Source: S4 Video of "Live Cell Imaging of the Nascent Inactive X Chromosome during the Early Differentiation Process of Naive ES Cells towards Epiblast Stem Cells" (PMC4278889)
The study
The authors shift female mouse ES cells from 2i plus LIF medium to FGF4 plus Activin A, which drives them towards epiblast-like cells, and use this to study how X-chromosome inactivation begins. They made lines expressing the Polycomb (PRC2) protein Ezh2 fused to the fluorescent protein Venus.

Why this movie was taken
It is part of the time-lapse tracking of individual nuclei. The cells are the transgenic XX line Z8.1, mixed before differentiation with non-fluorescent parental cells (1 to 3). Single greyscale panel, Venus channel: Ezh2-Venus is nuclear, and a local accumulation of it serves as the marker of a nascent inactive X chromosome. Wide-field, 40x oil objective; the figure stills are maximum projections of Z-stacks (10 planes, 1.2 µm steps), about 12 min apart. The printed clock is hours:minutes, 00:00 to 11:11; zero is 44 h 50 min after the medium shift. No scale bar is given.

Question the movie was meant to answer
How does the distribution of Ezh2-Venus within a tracked nucleus, and in any descendants, behave over several hours?

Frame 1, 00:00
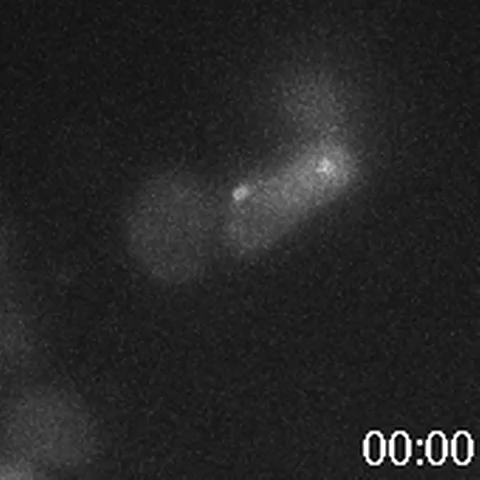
Female mouse ES cells keep both X chromosomes active while naive; as they move towards an epiblast-like state, they normally silence one. In other work, Xist RNA spreads along the chosen X, and Polycomb complexes then gather there. PRC2, through its catalytic subunit Ezh2, deposits H3K27me3 and helps stabilise repression. Ezh2-Venus therefore marks two pools: Ezh2 dispersed through the nucleus, and a local cluster taken to be a nascent inactive X. The marker reports recruitment, not silencing itself. The movie asks whether such clusters persist, appear or dissolve, and what descendants inherit.

Almost two days after the switch to FGF4 and Activin A, neighbouring nuclei are in different states. One elongated nuclear territory carries two Ezh2 concentrations above its diffuse pool, a compact one at the edge of one end and a more irregular one inside the other. If this is one nucleus, both X chromosomes may be recruiting PRC2, or there may be extra X chromosomes; if two nuclei abut or overlap in projection, each may simply have one inactive X. This frame cannot decide. The dimmer rounded nucleus alongside shows only diffuse Ezh2, so it has probably not formed a detectable cluster; lower transgene expression could also hide a weak one. The non-fluorescent parental cells are not visible in this channel.

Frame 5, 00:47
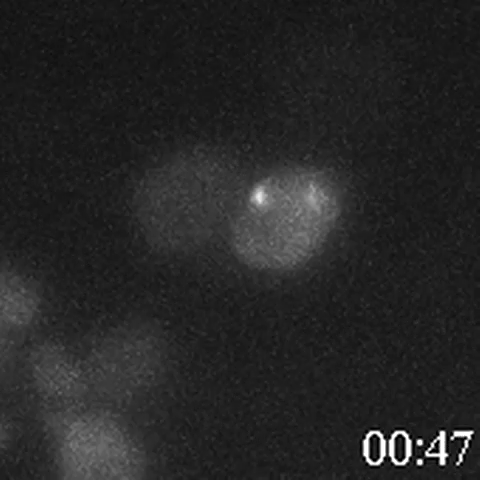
The elongated territory now looks like one interphase nucleus in which two chromosomal regions hold PRC2 at once. It shortens and rounds over 47 minutes into a single smooth outline, with both Ezh2-Venus clusters kept throughout, so two abutting nuclei become unlikely, though overlap in projection is not formally excluded. Ezh2 therefore probably marks both X chromosomes. That is common at this stage in other work: about half of differentiating XX ES cells show two Xist clouds at day 2, falling to about 12% at day 3 (PMC8206119). Tetraploidy with two inactive X chromosomes remains possible, although this nucleus is not clearly larger than its neighbour.

The clusters draw closer as the nucleus rounds, so the change in nuclear shape or a tilt probably carries them, rather than chromosomes moving independently. Cytoskeletal or neighbour forces may drive the rounding; it could also precede mitosis, but Ezh2 stays nuclear. The peripheral cluster remains compact, while the other fluctuates and is now more spread, with no clear loss. The adjacent nucleus still shows only diffuse Ezh2.

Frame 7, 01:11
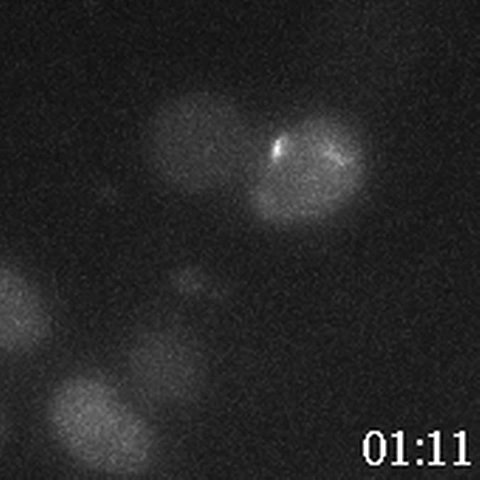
Both presumed X territories keep recruiting PRC2 while the nucleus around them is deformed. The nucleus stretches and flattens within about 12 minutes, then broadens again by 01:11, so its earlier rounding was a passing shape change and no longer favours approaching mitosis. Its flattened, slightly indented side faces the dimmer neighbour, so contact between the moving cells probably presses on it, though its own cytoskeleton or a tilt could contribute.

The two Ezh2-Venus clusters stay about equally far apart throughout, as expected if they sit on large, constrained chromosome territories. The compact one draws out along the nuclear edge, perhaps anchored near the lamina, as inactive X chromosomes often are in other cells; the other remains weaker and looks more thread-like. In other work, Polycomb proteins exchange on chromatin within seconds to minutes, so such persistence probably reflects continuous recruitment, perhaps sustained by Xist, rather than the same molecules staying bound. The neighbour still has only diffuse Ezh2.

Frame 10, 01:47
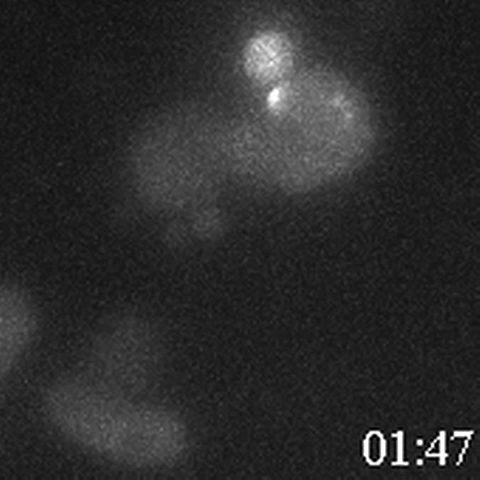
Both presumed X territories keep recruiting PRC2 while their nucleus changes shape again. The nucleus rounds up until 01:35, then broadens within 12 minutes and reaches toward the dimmer neighbour; spreading of the cell may flatten it, though part of that lobe could be the neighbour overlapping in projection. The compact Ezh2-Venus cluster stays at the nuclear margin, now in a notch, which fits peripheral tethering but does not prove it. The second cluster strengthens at 01:23 and falls back by 01:35 to about its 01:11 level, so there is no lasting trend.

A small, round, strongly fluorescent body appears beside this nucleus between 01:35 and 01:47. It is probably the condensed remains of a dying cell moving into view, since shrinkage would concentrate nuclear Venus, but autofluorescent debris would look similar. It is unlikely to have been shed or divided off, because the nucleus has not shrunk and keeps both clusters. Its brightness should not be read as Polycomb recruitment to an X. The neighbour still has no detectable cluster.

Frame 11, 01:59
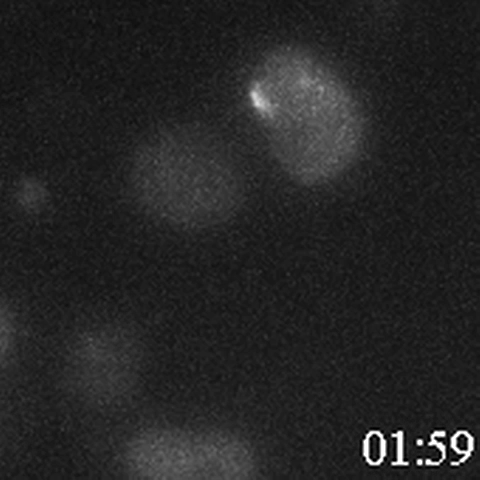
The nucleus recoils into a compact oval and keeps its asymmetric pair of Ezh2 territories. Within 12 minutes the lobe toward the dimmer neighbour is gone and a dark gap separates the two nuclei, so the cell has probably relaxed or pulled back. If the lobe was partly the neighbour overlapping in projection, simple separation would look the same; the neighbour has also rounded up.

The strong Ezh2-Venus cluster stays at the margin although the notch has vanished, and it now lies drawn out along the edge. This strengthens the case for a peripheral, perhaps lamina-associated, chromosome territory, though a turn of the nucleus could also show it more side-on. The second cluster is more granular and holds only about half its 01:47 signal, the faintest it has been. The dominant cluster dips slightly too, and a turn or a small focus shift could do this in one frame, so it is not yet evidence of PRC2 loss. The clusters lie closer together as the nucleus narrows, as passive carriage predicts.

The bright round body has left without removing either cluster, which supports a passing cell remnant or debris. The neighbour still has only diffuse Ezh2.

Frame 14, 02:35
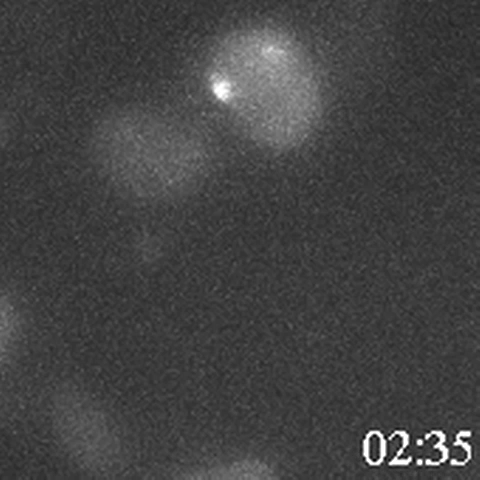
The second presumed X territory still holds Ezh2, so its faintness at 01:59 was not the start of PRC2 loss. It returns as a short streak by 02:11, weakens at 02:23 and is distinct again at 02:35. The whole field is also brighter now, so only contrast within the nucleus counts. Small shifts in focus or orientation could produce these swings as readily as changing PRC2 occupancy.

The dominant cluster stays on the margin facing the neighbour but alternates between shapes: compact at 02:11, a bar along a newly indented edge at 02:23, compact again by 02:35. Such quick reversals suggest a territory that bends or turns with its nucleus, rather than Polycomb spreading and retracting.

This nucleus and its dimmer neighbour move together while nuclei farther away shift in other directions, so the cells are probably migrating as a pair, perhaps adhering. The neighbour still forms no detectable cluster despite this shared environment.

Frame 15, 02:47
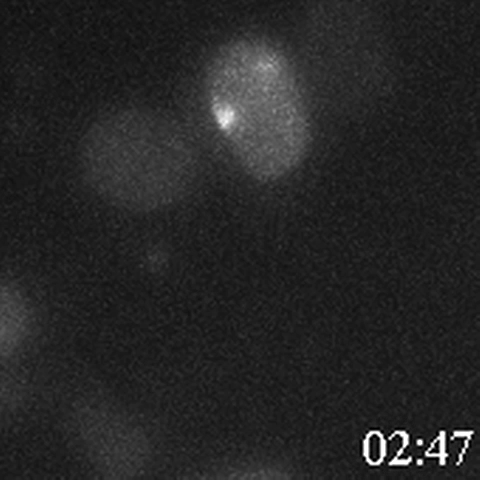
Both presumed X territories keep their Ezh2 and seem to be carried passively as the nucleus changes shape. Within 12 minutes the nucleus goes from broad and rounded to a narrower, longer oval. The clusters move closer across its narrowed width and farther apart along its length, so their overall separation barely changes. Chromosome territories embedded in a deforming nucleus would behave this way, although a turn of the nucleus could add to it.

The dominant Ezh2-Venus cluster stays on the margin facing the neighbour, now slightly wedge-shaped. The second cluster softens from a streak into a diffuse patch, within its earlier swings. The whole field is dimmer again, so neither cluster's lower brightness is evidence of PRC2 leaving.

The oval has a smooth edge and diffuse nuclear Ezh2, so the cell is still in interphase. The neighbour, now rounder, still shows no cluster.

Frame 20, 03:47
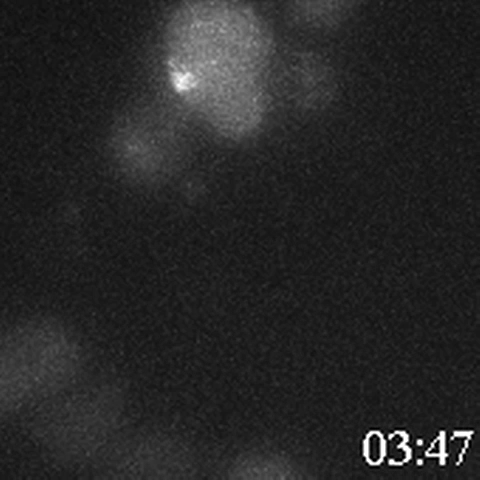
The two presumed X territories now differ more in their Ezh2. The dominant cluster persists throughout, while the second is a distinct spot at 02:59, weakens from 03:11, is a faint patch by 03:23 and is barely separable from the diffuse pool at 03:47. PRC2 may be leaving this chromosome, as would happen if one of two initially coated X chromosomes were reverting. However, the cluster has faded and returned before, and the nucleus has since broadened and turned, with its far end now at the edge of view, so loss is not established.

The nucleus is narrowest around 03:11, then widens as its neighbour meets or overlaps it. The dominant Ezh2-Venus cluster flattens into a bar along that boundary at 03:23 and is compact again by 03:35, which fits a peripheral territory briefly deformed by contact.

The neighbour looks smaller at 03:47, with a faint off-centre patch. This could be early Ezh2 recruitment, but a single blurred frame cannot distinguish it from a change in shape or focus.

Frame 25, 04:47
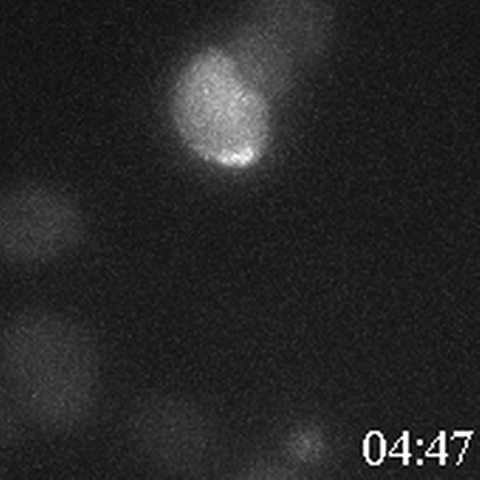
The nucleus now shows one clear Ezh2 territory, strengthening the case that PRC2 has left the second presumed X. The second cluster first returns: a patch at the opposite end at 04:11 is about as strong as at 03:11, but it weakens by 04:23 and does not hold. At 04:47 the nucleus is fully in view and sharply outlined, yet only fine grain remains beyond the dominant cluster. One X reverting would fit; clusters superimposed by rotation remain possible. Diffuse nuclear Ezh2 is also about a third brighter than at 03:47, probably because the nucleus has become more compact. This lowers the contrast of any cluster, though one as strong as before should still show.

The dominant cluster travels from the nuclear flank to one end: it seems to lie inside the outline at 04:23, stretches into a bar by 04:35, then becomes a marginal crescent. A peripheral territory on a turning nucleus would look this way, broad when face-on and thin when edge-on, so Polycomb spreading need not be involved.

A dim nucleus has moved in against the other flank. It overlaps the bright one at 03:59 and still touches it at 04:47. The small neighbour drifts off evenly labelled; its faint patch did not persist and no longer suggests early recruitment.

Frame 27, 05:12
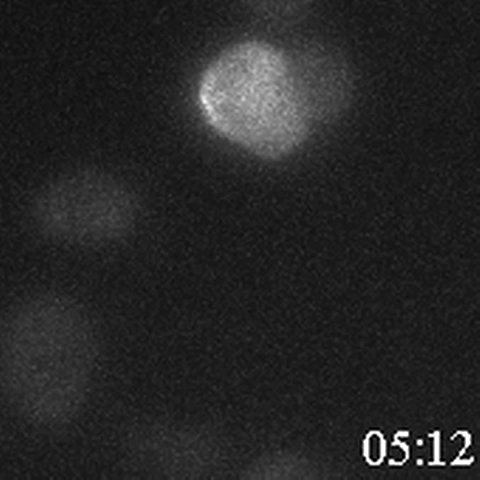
The remaining Ezh2 territory appears to ride around on a turning nucleus, with PRC2 still recruited to it. The marginal crescent at one end at 04:47 becomes a broad, irregular patch inside the outline by 04:59, then a thin, fainter arc along the flank away from the dim nucleus at 05:12. This face-on, then edge-on sequence supports a peripheral territory on a rotating nucleus; migration of the chromosome along the envelope is possible but would be unusually fast. The arc's weaker contrast could be flattening or orientation, so it is not yet PRC2 loss.

No separate second cluster emerges as the viewing angle changes, which makes permanent superimposition less likely and favours one X having lost detectable Ezh2. The irregular patch could still briefly have hidden two.

The dim nucleus stays against the bright one. Its elongated blur at 04:47 now resolves into two bodies, one abutting or overlapping the bright nucleus and one farther off. These were probably two nuclei in projection; a division cannot be read at this focus.

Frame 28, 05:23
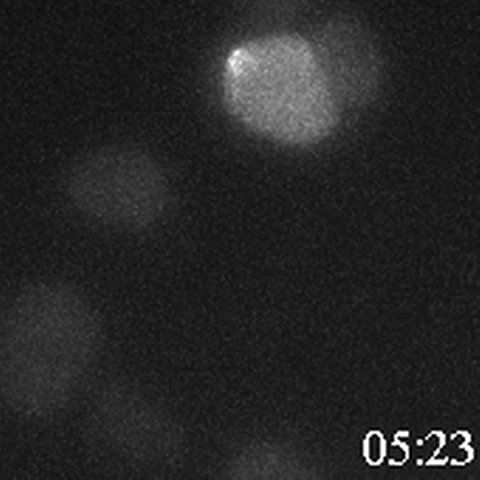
The remaining X territory still recruits PRC2 strongly, so the thin, faint arc at 05:12 was not the start of Ezh2 loss. Within 11 minutes it reappears as a compact, bright wedge at a corner of the nucleus, farther along the same flank and reaching a little inward. That recovery fits a flattened peripheral territory seen at a new angle, though local bending of the chromatin or a focus change could also gather the signal.

The nuclear outline hardly turns as the cluster shifts, so simple in-plane rotation of a rigid, asymmetric nucleus explains this poorly. The nucleus may turn while its cell and neighbour hold its overall shape, or it may tilt; short-range movement of the territory remains possible.

The wedge contains a few bright grains, probably parts of one territory, and no separate second cluster returns. The abutting dim nucleus travels along, still without detectable recruitment, so the two cells probably remain in contact.

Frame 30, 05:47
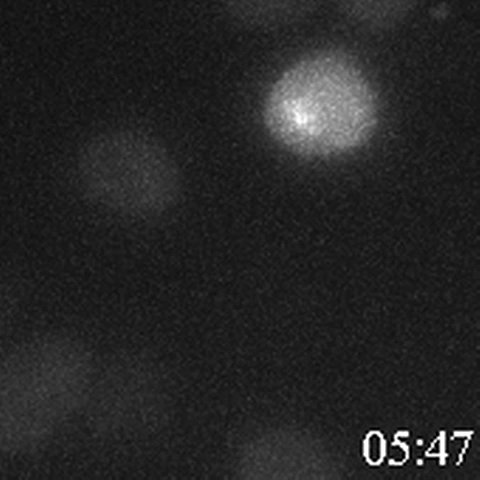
The remaining X territory keeps its PRC2 while its nucleus rounds up and pulls away from its partner. Little changes until 05:35: the angular nucleus still abuts the dim one, and the Ezh2-Venus cluster stays at its corner. Within the next 12 minutes a clear gap opens and the nucleus becomes almost circular, so the neighbour had probably helped to shape it. My inference of stable contact was too strong, although cytoplasmic links would be invisible here.

The cluster now lies well inside the outline as a broad patch with a bright core. A peripheral territory turned towards the viewer would look like this, and rounding with a tilt would explain so fast a shift better than migration through chromatin. No second cluster emerges.

The diffuse Ezh2 pool also brightens in this nucleus but not in others, probably because it is thicker or more compact. Rounding could precede mitosis, but Ezh2 is still nuclear and earlier rounding reversed.

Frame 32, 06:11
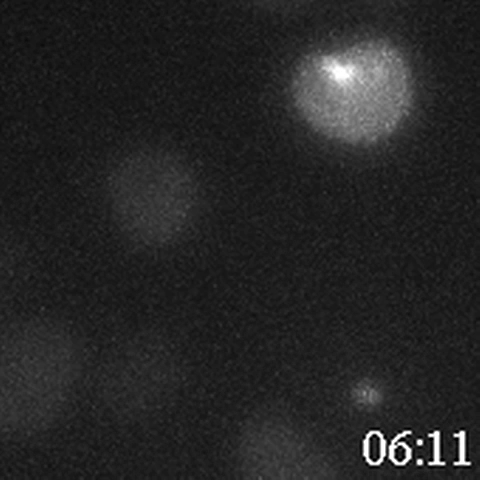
The remaining X territory still recruits PRC2 strongly, and its nucleus has probably turned through a large angle. The Ezh2-Venus cluster reaches the nuclear margin by 05:59, then lies near the opposite side 12 minutes later. Interphase chromosome territories in other cells are usually too constrained to cross a nucleus that fast, so rotation or tumbling of the whole nucleus, perhaps driven by cytoskeletal motors, explains the jump better. Frames this far apart cannot show which way it turned.

The nucleus becomes angular at 05:59 even though it stands clear of its former partner, so the cell's own cytoskeleton or unlabelled parental cells must also be able to shape it. It is nearly round again by 06:11 with Ezh2 still nuclear, so the rounding at 05:47 did not lead into mitosis.

The cluster is now compact and sits beside a shallow notch, as it did at 01:47. This recurrence fits a territory close to the envelope, but does not show that it causes the indentation. No second cluster appears in this new orientation, further supporting loss of detectable Ezh2 from the other presumed X.

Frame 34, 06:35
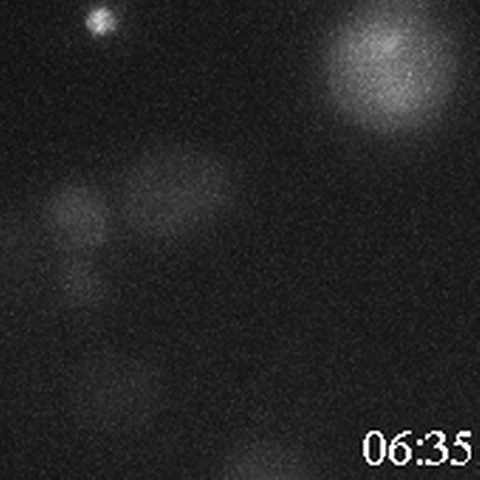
The remaining X territory loses its sharp Ezh2 contrast within 12 minutes, either because the cell is entering mitosis or because its nucleus has left the focal plane. PRC2 is still concentrated at 06:23, but as a weaker, broader cap on a small bulge at the margin beside the notch, so the territory had already flattened or turned. By 06:35 the labelled body is rounder, slightly larger and soft-edged, with only a faint patch above the diffuse signal.

If the nuclear envelope has broken down, unbound Ezh2-Venus would spread into the cytoplasm. In other work PRC2 stays on mitotic chromosomes but is not enriched on the inactive X (PMC12431858), so the cluster could lose its contrast even if chromatin keeps some Ezh2. That would fit the enlargement and dimming, but no condensed chromosomes are recognisable, and defocus would also broaden and dim a nucleus. A small body elsewhere remains sharp, which does not exclude a depth difference. Lasting PRC2 loss therefore cannot be inferred; two daughter nuclei, or the cluster returning in one nucleus, would decide. The dim nucleus that once travelled alongside still shows only diffuse Ezh2.

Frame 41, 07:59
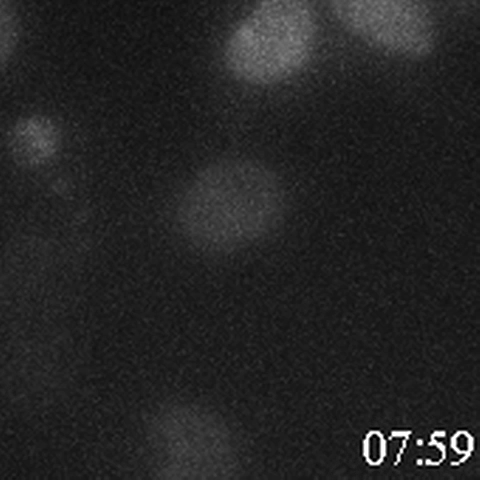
The cell has divided, which settles 06:35 as entry into mitosis rather than defocus. The rounded body keeps its soft edge through 06:47, when the faint Ezh2 patch no longer stands out, and is two bodies by 06:59. Each is then brighter toward its outer side, probably where Ezh2 is held on or rejoining the separated chromosomes while the rest is still cytoplasmic. By 07:35 the signal fills two larger, sharply bounded nuclei, each with roughly half the mother's Ezh2-Venus, so the envelopes have probably re-formed and resumed importing it.

Neither daughter has a convincing Ezh2 territory by 07:59, so the cluster was not visibly passed through division. In other cells, Xist leaves the inactive X during mitosis and recoats it in early G1, while PRC2 stays on mitotic chromosomes without favouring that X and H3K27me3 is retained (PMC12431858). PRC2 may therefore gather again, or this nascent state may have been lost. A slightly brighter spot near the edge of the less hidden daughter at 07:59 is too weak to call recruitment, and both nuclei are partly out of view.

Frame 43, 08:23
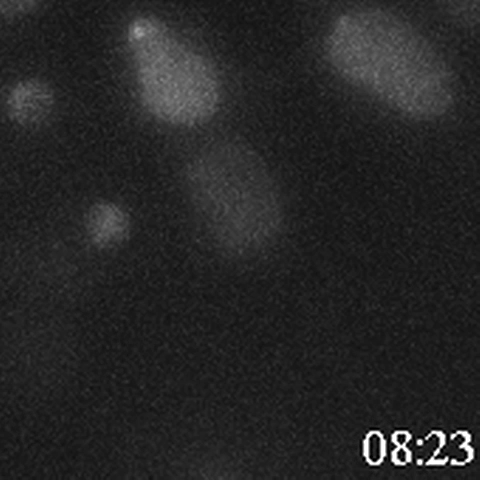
PRC2 is gathering again in one of the two daughters, so the Ezh2-marked state was not simply lost at division. A small, sharp Ezh2-Venus cluster stands out at one end of this nucleus by 08:11, a little over an hour after the two bodies were first separate, and persists at 08:23. It is smaller than the mother's cluster, as expected if recruitment is rebuilding in early G1, perhaps as Xist recoats the same X. The movie cannot identify which X this is. The doubtful spot at 07:59 lay on the same side of this same nucleus, so gathering may already have begun then.

Its sister, now almost fully in view, shows no comparable cluster. It may be slower, have lost the state, or hide a weak cluster by orientation.

The cluster stays at the tip as that nucleus turns and becomes pear-shaped, again fitting a peripheral territory carried along with its nucleus. The daughters move apart, while the dim nucleus elongates with only diffuse Ezh2.

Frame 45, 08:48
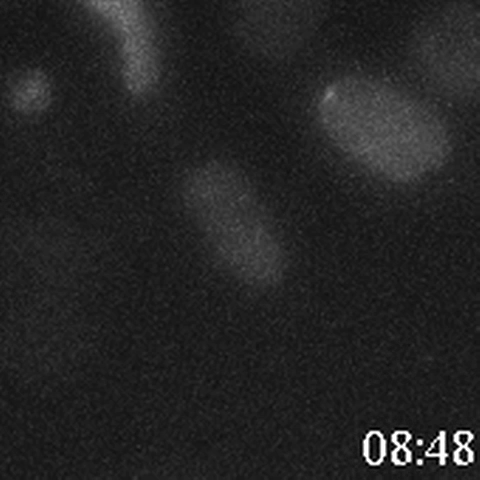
Both daughters have now gathered PRC2 into a local territory after division, so the sister had not permanently lost the state. A small Ezh2-Venus spot appears at one end of the sister nucleus by 08:35, about an hour and a half after the two bodies were first separate, and is sharper by 08:48, slightly drawn out along the margin. It becomes detectable about 24 minutes later than in the first daughter, so recruitment may rebuild at different rates, although orientation could have hidden a weak cluster earlier. Recovery in both fits inheritance of the mother's single marked X, through a chromatin memory such as H3K27me3 or renewed Xist coating, but the movie cannot show that it is the same X.

The first daughter stretches into a narrow, bent nucleus, probably squeezed or pulled as its cell migrates. Its cluster-bearing tip has left the field, so the missing cluster is not loss. The dim nucleus narrows, still with only diffuse Ezh2.

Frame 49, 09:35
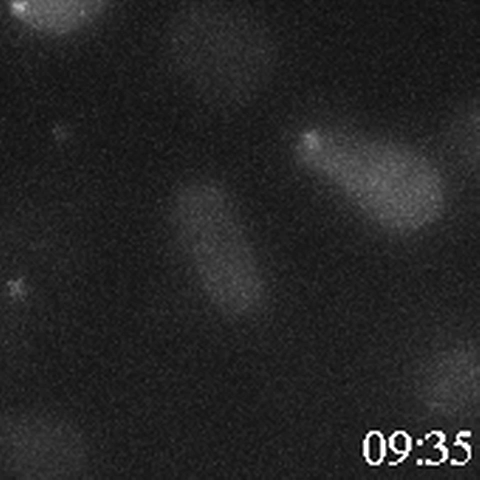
PRC2 stays recruited in both daughters, without a clear build-up in the sister. Her Ezh2-Venus cluster persists in every view for an hour from its first appearance, at fluctuating strength. It is a small marginal streak until 09:11, weaker than at 08:48, reaches a little inward by 09:23 and is a broader patch with a bright core at 09:35, when its signal is back to about its 08:48 level. Continued Xist recoating and Polycomb loading in early G1 could contribute, but the tip has also narrowed, and a bunched or turned territory would look larger.

The sister nucleus lengthens by 09:23 and then becomes pear-shaped, with the cluster still at its narrow end. The first daughter's cluster also sat at a tapered tip, which fits a peripheral territory, though not a cause of the taper.

The first daughter pulls in its long tail by 09:00. A bright marginal cluster comes into view at 09:23 and stays, so this is almost certainly the same nucleus, and its stretching was reversible and did not cost it PRC2. The dim nucleus broadens and narrows again without a cluster.

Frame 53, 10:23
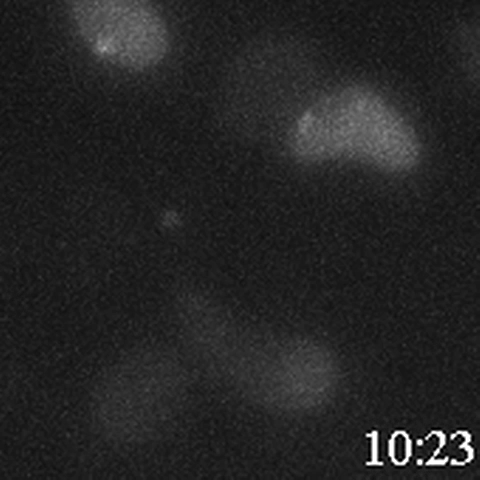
Both daughters keep PRC2 on one territory nearly three and a half hours after division, so the recovered state is stable over this period despite strong nuclear deformation. The sister's taper broadens by 09:59, the nucleus is oval at 10:11, and it bends into a kidney shape by 10:23. Her Ezh2-Venus cluster stays at the same end throughout, so peripheral placement does not depend on a narrow tip. No labelled nucleus fills the concavity; her own cytoskeleton or an unseen parental cell may produce it.

As the tip widens, the cluster is again a small spot, then a weaker streak along the margin, as a territory that is less bunched or turned would look. The final weakening is one frame against a brighter diffuse pool, so it is not evidence of loss.

The first daughter's cluster remains sharper, perhaps reflecting stronger recruitment or better focus. The dim nucleus bends and draws out a tail, still without a cluster.

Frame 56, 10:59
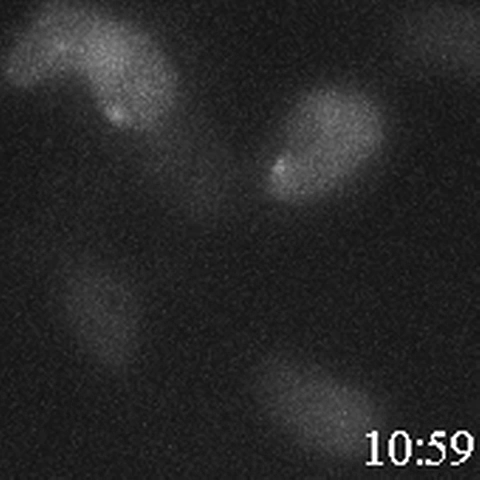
Both daughters still concentrate PRC2 on one territory about four hours after division. The sister's weak streak at 10:23 was a passing change, not loss: her Ezh2-Venus cluster is a distinct small spot by 10:35 and one of the sharpest features in her nucleus by 10:59. Her kidney bend relaxes and the nucleus becomes pear-shaped by 10:47, with the cluster again at the narrower end, then fills out slightly. The territory follows these changes as passive carriage predicts, so the sharper contrast may be orientation rather than added Polycomb.

The first daughter holds her cluster on the margin as a second labelled nucleus almost certainly overlaps her, making an arched outline. At 10:35 she is rounded and almost fully in view; 12 minutes later the labelled area is about three quarters larger and its total signal about two thirds higher, too much for one nucleus bending. The broad brightness at the bend at 10:59 is probably summed signal from the overlap, so it should not be read as a second X recruiting PRC2. A separate faint spot lies in the other arm at 10:47 and 10:59 and may be weak recruitment in the incoming nucleus.

The dim nucleus pulls in its tail, then lengthens, still without a cluster.

